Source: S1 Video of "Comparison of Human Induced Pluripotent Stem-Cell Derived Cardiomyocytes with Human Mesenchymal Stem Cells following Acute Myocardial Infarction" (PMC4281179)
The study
The authors inject human cardiomyocytes made from induced pluripotent stem cells (hiPSC-CMs), or human mesenchymal stem cells, into rat hearts after tying off a coronary artery, and compare heart function, scarring and engraftment four weeks later.

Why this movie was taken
It is part of the basic description of the hiPSC-CMs in the dish. The cells were bought from Cellular Dynamics International and grown on gelatin-coated plates at 37°C and 5% CO2; they are shown at one week of culture. The line expresses a red fluorescent protein, but this movie is a single grey transmitted-light view (it looks like phase contrast; the paper does not say) with no fluorescence colour. There is one panel, with no clock, label or scale bar; the frame interval, playback speed and magnification are not given. The paper does not say whether these cells carried the iron oxide particles used for tracking. The dark strip at the right edge is not explained.

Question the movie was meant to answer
What do these cells do in culture without any applied stimulus, and is it the same across the field?

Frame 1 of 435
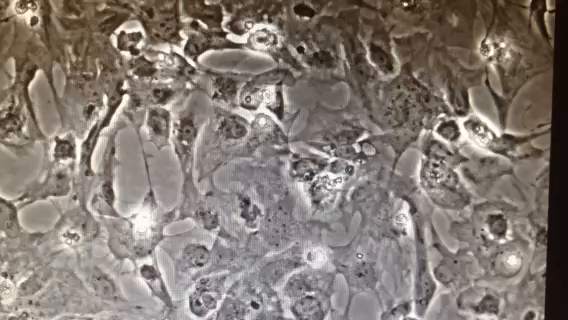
These human iPSC-derived cardiomyocytes have spread on gelatin into a connected but incomplete sheet, the arrangement that would let them beat as a tissue. Granular cell bodies, many with dense material probably gathered around the nucleus, reach each other through flat lamellae and taut strands. The smooth, featureless ovals between them are probably bare substrate, and their rounded edges suggest that the bordering cells pull against their adhesions. Bright, rounded bodies sitting on the sheet are probably poorly attached or dying cells and debris, which are common after thawing and plating.

From other work, such cells are immature and fire on their own: pacemaker currents and calcium cycling within the cell bring the membrane to threshold, calcium enters and releases more from the sarcoplasmic reticulum, and sarcomeres shorten. Gap junctions can pass each action potential to neighbours, so a well-joined sheet contracts as one, while gaps or poor contacts could leave patches with separate rhythms or passive cells that are merely tugged.

With no stimulus applied, the movie tests whether the cells beat and how widely they share a rhythm. This single frame establishes contact and spreading, but neither contraction nor its phase; sarcomeres and electrical coupling are not resolved.

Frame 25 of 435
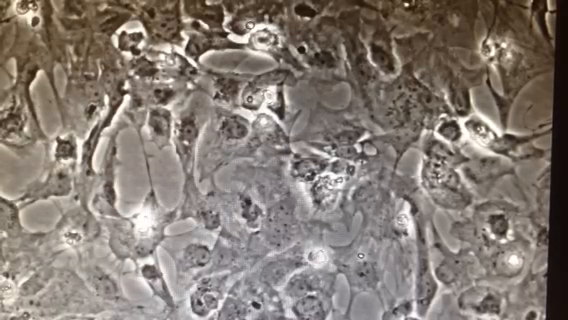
The cardiomyocytes complete a spontaneous beat in this interval. Around frame 9 the cells move over a large part of the sheet: the ringed cell below the long horizontal oval is pulled aside by about 2% of the length of the paired ovals, the tall bright-edged cell beside the central patch and the rounded body next to the droplet-ringed cell move about as far in other directions, and by frame 23 all have come back. Because neighbours move in different directions while the whole view drifts only slowly, this is force within the sheet.

In other work, pacemaker currents bring such cells to threshold, calcium shortens the sarcomeres, and calcium removal lets them lengthen. The outward stroke is probably contraction and the return relaxation, but dense cell bodies widen during the stroke, which leaves the opposite order possible. Cell positions renew only every four or five frames, as if a live display had been filmed, so each beat is caught in about four steps.

The strand between the paired ovals and the granular cell at their upper end stay still, so these cells are passive, firmly attached or balanced between pulls.

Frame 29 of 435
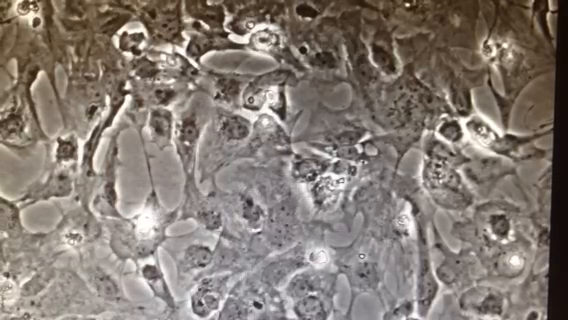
The cardiomyocytes begin their next beat in these few frames. Between frames 26 and 27 the ringed cell, the tall bright-edged cell, one side of the bright cluster and the dark elongated cell beside the paired ovals all move together, and by frame 29 they are part-way through the stroke. Starting in the same step in separate parts of the sheet fits cells triggered by a shared electrical signal, with calcium entering and sarcomeres starting to pull at nearly the same moment.

The thin strand between the paired ovals does not move measurably, so little of this force reaches it or the pulls on its two ends cancel. Its straightness therefore says little about whether the rest of the sheet is active. Voltage and calcium are not shown, and the steps of four or five frames are too coarse to tell which patch fires first.

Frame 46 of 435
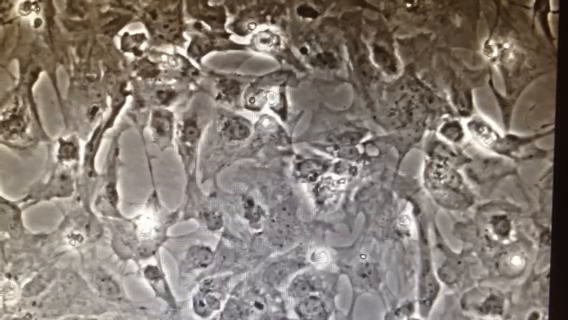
The cardiomyocytes finish the stroke already under way and return, completing a second beat. The ringed cell, the tall bright-edged cell and the rounded body beside the droplet-ringed cell are fully displaced around frames 32 to 36, then swing back between about frames 37 and 42 and are near their starting positions by frame 46. The two strokes lie about 22 frames apart. If the movie runs at 30 frames per second, which is not stated, that is roughly one beat in 0.7 seconds.

The same cells move along the same paths as before, so the pattern is set by which cells pull and where they are anchored. Near the dark edge the droplet-ringed cell takes part, whereas the heavily granular cell close to it stays nearly still. The sheet therefore shares timing but not movement: some cells shorten or are towed, while others are non-contractile, tightly attached or shielded from the pull.

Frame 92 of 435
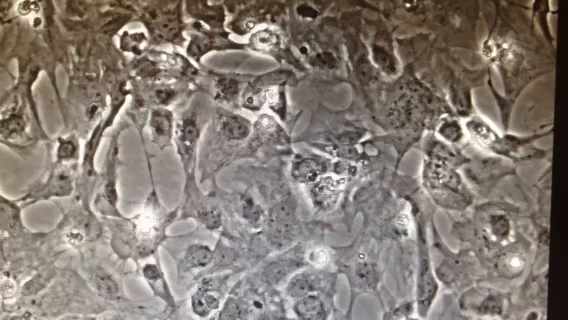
The cardiomyocytes now beat with a steady rhythm: strokes come near frames 51, 70 and 89, with returns near 61 and 80. Intervals of 19 to 20 frames indicate repeated, regular pacing. Distant places keep step, including the ringed cell under the horizontal oval, the droplet-ringed cell near the dark edge and the dark elongated cell beside the paired ovals.

The dense cell bodies in the central patch pale in the displaced phase of each beat and darken on the return, and they move with it, so their paleness at frame 92 belongs to the beat. A change in cell thickness, or slight spreading of the dense material, probably alters their contrast. Moving together across gaps in the sheet fits gap-junction coupling through the bridging cells, as known from other work, although mechanical tugging must carry some neighbours.

The heavily granular cell near the dark edge and the strand between the ovals still move very little, so rhythm is shared more widely than motion.

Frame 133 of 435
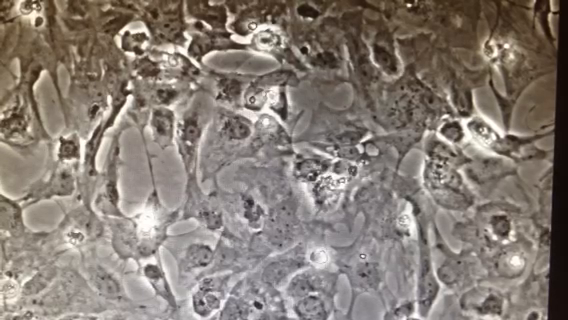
The cardiomyocytes keep beating together, but this beat comes late. They return near frame 99, hold that position until the next stroke near frame 113, and return again near frame 127. The stroke-to-stroke interval stretches to about 24 frames from the earlier 19 or 20. The ringed cell, the tall bright-edged cell and the rounded body beside the droplet-ringed cell all wait and move together, so the delay is not confined to one patch.

A slower approach to threshold in the cells that set the pace would delay the whole sheet in this way. A hesitation in the display being filmed could do the same, because the displaced phase is held longer too.

The dense central cell bodies darken and pale in time with these movements as part of the sheet's beat. The curved border of the large granular cell and the strand between the ovals hardly move, which shows that local anchoring limits what a shared beat does to each cell.

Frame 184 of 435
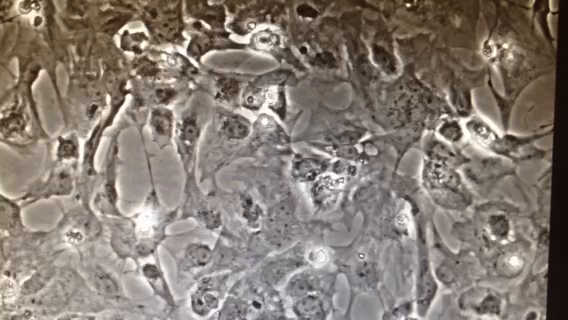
The cardiomyocytes go on beating together while their rhythm stretches and then tightens. Strokes come near frames 141, 160 and 175, so the interval from the previous stroke is about 28 frames, followed by about 19 and 15. The ringed cell, the bright cluster, the tall bright-edged cell and the rounded body beside the droplet-ringed cell all change pace together, so one timing governs these patches.

A pause followed by quicker beats could reflect a wandering pacemaker, since the membrane's slow drift to threshold varies with calcium load and temperature. It could also be a lag and partial catch-up in a filmed display, and the frames cannot separate the two.

On the far side of the paired ovals, the dark elongated cell shifts by a little under 1% of the ovals' length with each beat, whereas the strand between the ovals stays straight. The force passing between these cells is therefore uneven.

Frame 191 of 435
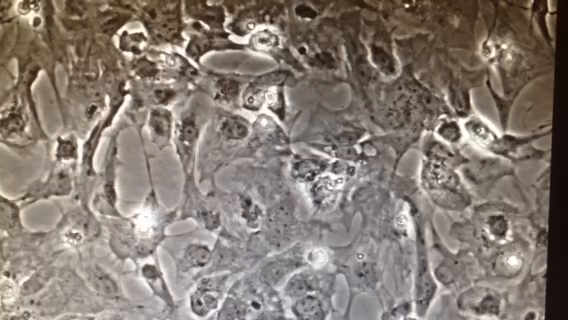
The cardiomyocytes complete the return half of a beat and then hold still. By about frame 189 the ringed cell has swung back by more than 1% of the paired ovals' length, and the tall bright-edged cell and droplet-ringed cell have also gone back to their pre-stroke positions. If the outward stroke is contraction, this is relaxation, in which calcium is pumped back into the sarcoplasmic reticulum and out of the cell and the stretched attachments recoil.

The heavily granular cell beside the dark edge keeps its granules in place throughout, although the droplet-ringed cell close to it moves. It is therefore not a good gauge of the sheet: it may not contract, or its adhesions may hold it. In other work, 17% of single iCell cardiomyocytes, the same supplier's cells, did not beat on their own (PMC8699770), so a mixture of active and passive cells would be unsurprising.

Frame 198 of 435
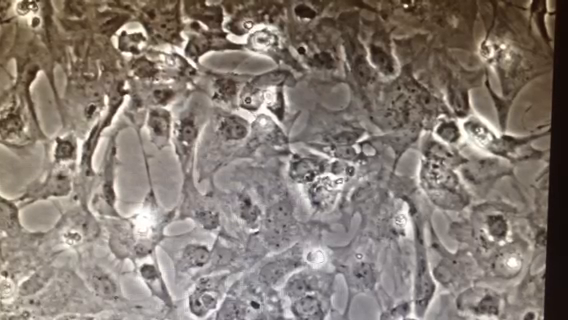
The cardiomyocytes make another synchronous stroke, close to frame 193. The ringed cell is pulled toward the granular cell beside it by nearly 2% of the paired ovals' length. In the same few frames the tall bright-edged cell moves just as far, the two sides of the bright cluster are drawn apart, and the rounded body shifts away from the droplet-ringed cell. They stay displaced at frame 198.

The dense central cell bodies become paler as they move, so their paling is part of this beat. Separation of the cluster's two sides suggests that it is passive material stretched by contracting neighbours, though it could also be spreading again as its own cells relax.

The strand between the paired ovals stays straight within the same frames. Strong motion beside stillness means that a calm patch cannot be taken as a quiet sheet; contractile strength, coupling and attachment probably differ from cell to cell.

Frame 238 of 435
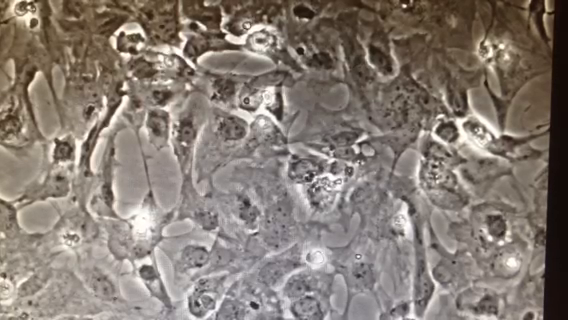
The cardiomyocytes beat regularly again, returning near frame 203, striking near 212, returning near 222 and striking near 232. The intervals are back to about 19 or 20 frames, so the uneven spell has passed. At frame 238 the sheet is held in its displaced phase, with the ringed cell, the tall bright-edged cell and the rounded body beside the droplet-ringed cell all away from their resting side.

The dark elongated cell beside the paired ovals moves a little with each beat, in time with those larger movers. It could be contracting weakly or being towed by a neighbour. The strand between the ovals keeps straight, probably because its attachments hold it or the pulls on its ends cancel.

A steady interval with the same movements each time fits repeated calcium cycles started by the cells' own pacemaking, since no stimulus is applied. The movie reports the mechanical result only, so the calcium cycle is inferred from other work.

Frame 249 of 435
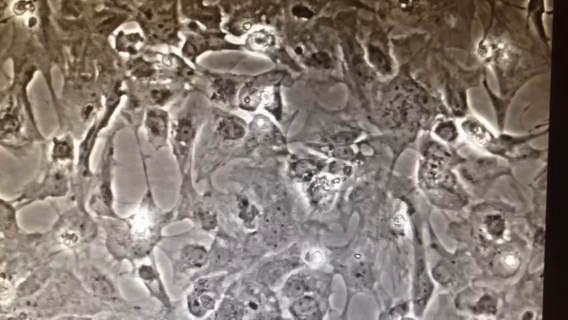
The cardiomyocytes return from the last stroke in this interval. Between about frames 241 and 246 the ringed cell moves back by almost 2% of the paired ovals' length, the rounded body moves back toward the droplet-ringed cell, and the two sides of the bright cluster come together again. All are in place by frame 249, before the next stroke.

In other work, relaxation of such sheets has a fast phase and a slower one (PMC7511828), and the quick return with a small slow tail seen over repeated beats here would fit that. Elastic recoil of the stretched cells and adhesions probably adds to calcium removal.

The granular cell at the upper end of the paired ovals keeps its scalloped border against the bare substrate. Its free margin stays still even though cells elsewhere are moving, so this cell probably generates little force or holds firmly to the gelatin.

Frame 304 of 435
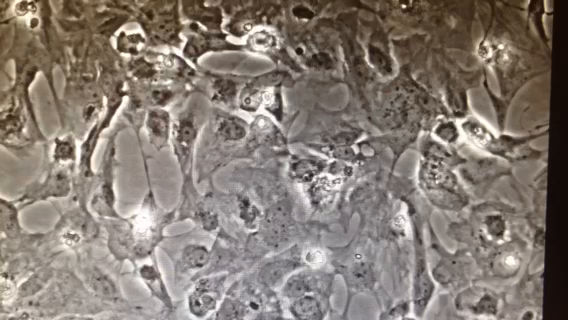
The cardiomyocytes complete three more synchronous beats, with strokes near frames 251, 274 and 293 and returns near 264, 283 and 303. Intervals of 19 to 23 frames keep to the established rhythm within the coarse steps of the image. The sudden change just before the end is the last of these returns, in which the ringed cell, the dark elongated cell beside the paired ovals, the bright cluster and the rounded body near the droplet-ringed cell all swing back together.

The same cells repeatedly move in the same directions, so the sheet's mechanics are stable: the active cells pull on a fixed network of neighbours and adhesions. Movement near the paired ovals is weak, while that near the central patch and the dark edge is stronger, which shows one timing with uneven force.

Pacemaker firing with gap-junction spread, known from other work, is the most direct explanation. Cells pulling on one another could help hold the rhythm, and the frames do not separate these contributions.

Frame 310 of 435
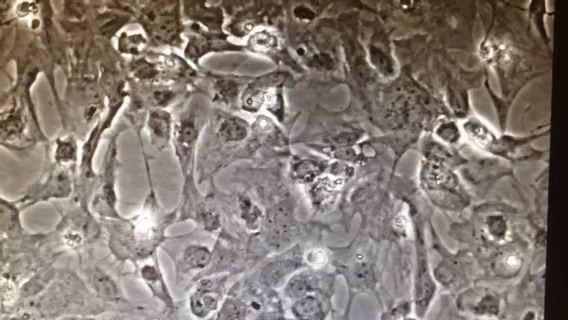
The cardiomyocytes are in the short pause between one return and the next stroke. The rounded body and droplet-ringed cell hold their positions, and the ringed cell creeps slightly further along its return path, a slow tail that fits late relaxation if the outward stroke is contraction. The sheet's small sideways movement is otherwise drift of the view.

In cells that pace themselves, this is when the membrane would drift back toward threshold through pacemaker currents and calcium leaving the cell, as known from other work. The pause is part of the rhythm, so stillness over these few frames does not mean that the cells are quiescent. The strand between the paired ovals is straight here as it is during strokes, so it cannot be used to tell the two phases apart.

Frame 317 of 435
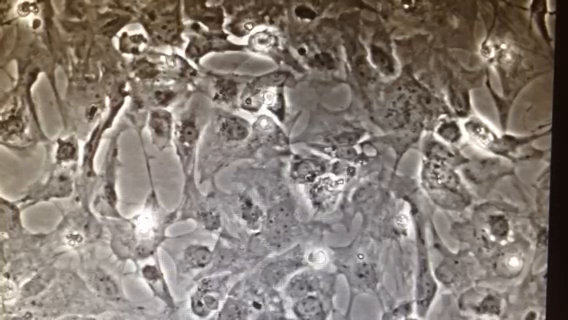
The cardiomyocytes strike again near frame 312. Within these few frames the ringed cell moves about 2% of the paired ovals' length, the tall bright-edged cell is pulled nearly as far, and the rounded body shifts away from the droplet-ringed cell. This stroke comes about 19 frames after the last, so the beat keeps its time. Distant cells move in the same step, which means any delay across the field is shorter than the four or five frames between image updates.

In other work, excitation crosses iPSC-derived cardiomyocyte sheets at about 0.05 to 0.2 metres per second (PMC9031673, PMC7511828). That would cross a field like this very quickly, so near-simultaneous movement is expected if the cells are electrically joined.

The heavily granular cell near the dark edge stays nearly still beside the moving droplet-ringed cell. It follows neither neighbour, so adhesion or lack of contractile machinery probably isolates it mechanically.

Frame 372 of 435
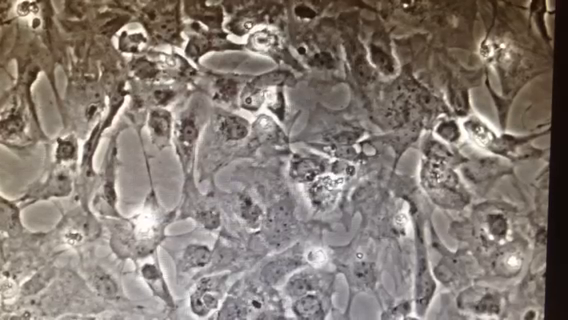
The cardiomyocytes run through nearly three regular beats, returning near frames 322, 341 and 360 and striking near 331, 350 and 369. Each interval is about 19 frames. At 30 frames per second, still a guess, that is a little over 90 beats per minute, fast but plausible: in other work single iCell cardiomyocytes averaged 44 with a wide spread (PMC8699770), and an iPSC-derived group at 36°C reached 78 (PMC10098744).

Beside the dark edge, the droplet-ringed cell stretches and shortens with each beat as its far side and the rounded body next to it move, while the heavily granular cell close by barely changes. The ringed cell and the tall bright-edged cell keep time with them.

Regular repetition from separate patches shows that they share a rhythm. It does not show which cells set it, because the image steps are too coarse to rank their onsets.

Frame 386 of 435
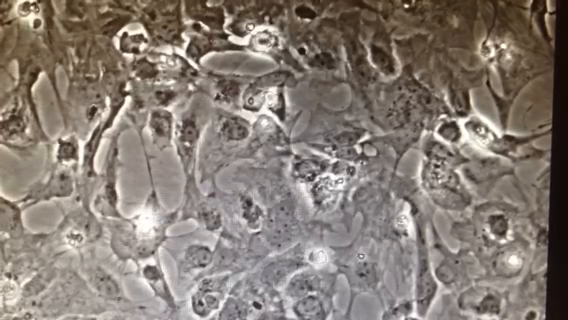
The cardiomyocytes return from a stroke around frame 379 and hold that position to the end of the interval. The rounded body moves back toward the droplet-ringed cell by nearly 2% of the paired ovals' length, and the ringed cell, the tall bright-edged cell and the bright cluster reverse their displacements in the same steps.

The dense central cell bodies darken and sharpen as they move back, so their contrast tracks the mechanical cycle. Cell thickness or the packing of dense material probably changes with each beat, which is why phase contrast reports it.

The dense material is darkest and most compact in this phase, as might be expected of a shortened, thickened cell. This leaves room for the opposite reading, in which the return is shortening and the quicker stroke is recoil; only sarcomere or calcium imaging would decide.

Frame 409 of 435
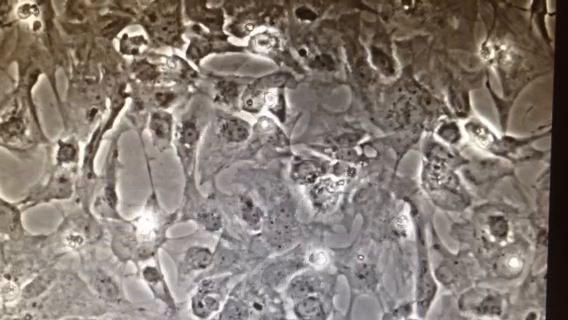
The cardiomyocytes strike near frame 388, return near 398 and strike again near 407, holding the 19-frame rhythm. At frame 409 they are in the displaced phase. The ringed cell and the tall bright-edged cell repeat their earlier paths, and the rounded body beside the droplet-ringed cell again moves away from it, so force is produced at the same places each time.

The dense central cell bodies pale with each stroke and darken between them while moving by a little under 1% of the paired ovals' length, so this softening is part of the beat. The strand between the ovals, the narrow dark cell and the granular cell at the ovals' upper end stay still.

These still cells sit beside active ones, so poor electrical contact is only one possibility. They may be non-myocytes or immature cells with few sarcomeres, or may be anchored too firmly to be towed.

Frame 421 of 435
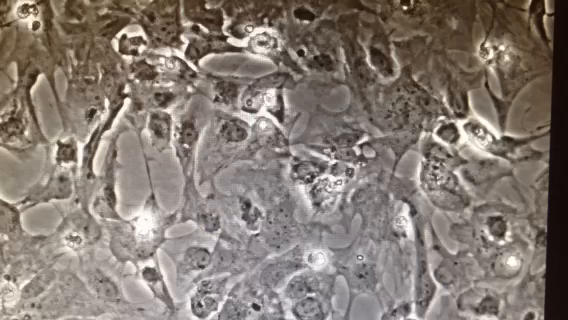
The cardiomyocytes return from the previous stroke near frame 417 and have regained their pre-stroke positions by frame 421. The tall bright-edged cell, the ringed cell, the rounded body beside the droplet-ringed cell and the bright cluster all reverse together, as in earlier beats. The general sharpening of granules in the last step is a compression refresh laid over this, because it also affects cells that do not move.

Near the dark edge, the heavily granular cell keeps its granules against its curved border while the droplet-ringed cell shifts. The contrast between these nearby cells has held over many beats, which makes a lasting difference in contractility or attachment more likely than a missed beat.

The return needs the sheet to be elastic: adhesions and the cytoskeleton probably store part of the force of each beat and bring the cells back to the same place.

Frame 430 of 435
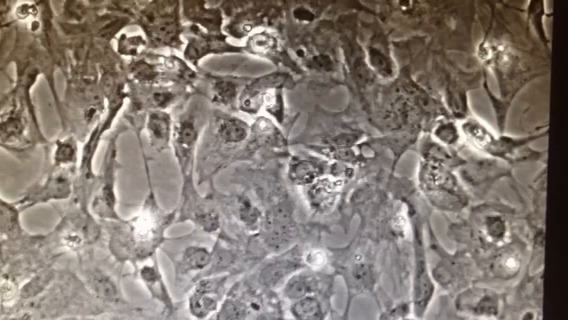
The cardiomyocytes strike once more near frame 426 and stay displaced at frame 430. The rounded body moves away from the droplet-ringed cell, the ringed and tall bright-edged cells are pulled aside, and the dark elongated cell beside the paired ovals shifts a smaller distance in the same step. The dense central cell bodies pale as they move, as in earlier strokes.

The interval since the previous stroke is again about 19 frames, so the rhythm has been steady since the uneven spell. Unstimulated beating of this regularity fits cells driven by their own pacemaker currents and calcium cycling, with electrical coupling giving separate patches one timing.

The heavily granular cell and the strand between the ovals still hardly move. The sheet is therefore uniform in rhythm wherever movement can be followed, and uneven in how much each cell moves.

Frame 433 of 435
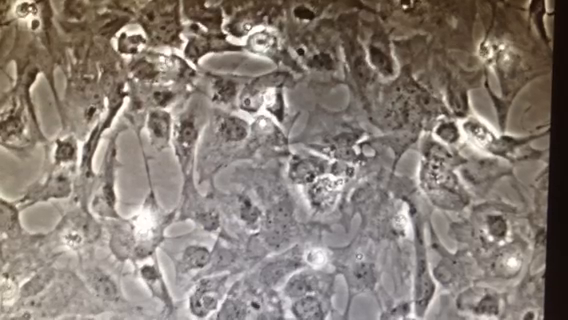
The cardiomyocytes hold the displaced phase of the latest beat over these few frames. The tall bright-edged cell, the dense central cell bodies and the dark elongated cell beside the paired ovals keep the positions reached in the stroke, with only slight further movement of the ringed cell, while the whole view shifts more quickly than before.

In earlier beats this phase lasted about half the cycle before the return, so a hold of three frames is expected. If the stroke is contraction, calcium would still be high and sarcomeres shortened, though neither is imaged. The still strand between the ovals adds nothing about the beat because it does not move in any phase.

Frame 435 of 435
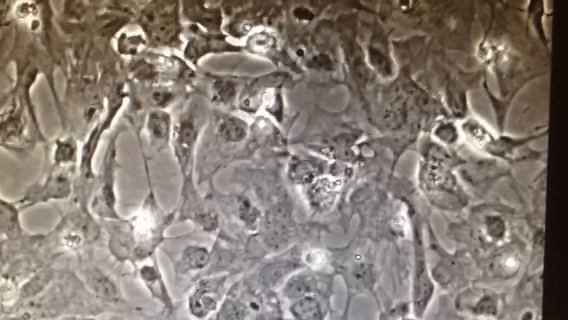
The cardiomyocytes end the movie within a beat, still in the displaced phase, with no return begun that can be told apart from the lurch of the view. The uneven shift in the last step, larger near the dark edge than around the paired ovals, carries the edge with it and so is not a local pull.

For the movie's question, the cells beat spontaneously: 22 strokes and 21 returns occur without applied stimulus. The interval is steady at about 19 to 20 frames apart from one slower, then quicker, spell. Patches near the ringed cell, in the centre and beside the dark edge keep the same rhythm, while several cells between them hardly move.

A sheet joined electrically would behave in this way, with differences in sarcomere content and attachment deciding how much each cell moves. The frames do not show calcium, voltage or the site that sets the pace.

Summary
These human iPSC-derived cardiomyocytes beat spontaneously as a connected but incomplete sheet. Over frames 1 to 435 they make 22 strokes and 21 returns, first near frame 9 and last near 426. From other work, such cells pace themselves: pacemaker currents and calcium cycling trigger calcium release, sarcomeres shorten, and gap junctions can pass the signal on.

The beats are small, at most about 2% of the length of the paired ovals, and lie beneath a drift of the view that is several times slower. The ringed cell below the horizontal oval, the bright cluster, the tall bright-edged cell and the rounded body beside the droplet-ringed cell move most, in different directions but together. The dense central cell bodies pale and darken with each beat. Strokes come every 19 to 20 frames or so, apart from one spell (frames 89–175) when intervals stretch to 24 and 28 and then shorten to 15. The frame rate is unknown; at 30 frames per second the steady rhythm would be a little over 90 beats per minute.

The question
Yes: without any stimulus the cells contract and relax repeatedly. The timing is the same across the field as far as the image can show: about 60% of the area moves with the beat, and distant patches step together (frames 193, 312 and 426 are clear strokes; 203, 303 and 417 clear returns). The amount of movement is not the same. The strand between the paired ovals, the granular cell at their upper end, the narrow dark cell and the heavily granular cell near the dark edge hardly move.

Cell positions renew only every four or five frames, as if a live display had been filmed, so each beat is caught in about four steps. This is too coarse to show where a beat starts or how it spreads, assumes that no extra beats fall between updates, and leaves the slow spell open to a lag in the display. Voltage and calcium are not shown.

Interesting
First, nearly still cells sit beside strongly moving ones for the whole movie. They could be non-myocytes, immature cells with few sarcomeres, or cells held by strong adhesions; in other work 17% of single iCell cardiomyocytes did not beat (PMC8699770). I am sure of the difference, not its cause. Calcium imaging followed by troponin T, fibroblast-marker and vinculin staining would separate these.

Second, the two halves of the beat differ: one stroke is about 1.4 times faster than the other, on average over the field. Its speed and the slow tail of the return suggest that the fast stroke is contraction, but dense cell bodies widen during it and look darkest and most compact after the return, which suggests the reverse. My confidence in either is moderate to low. Fluorescent sarcomeres or calcium recorded at a higher rate would decide it.

Third, the rhythm slows and then quickens once, in every moving patch together. This could be a wandering pacemaker in a coupled sheet or a hesitation of the display. I am sure of the timing in the frames, not that it is biological. A longer recording straight from the camera, with a voltage dye and then a gap-junction blocker, would test both the irregularity and the coupling.

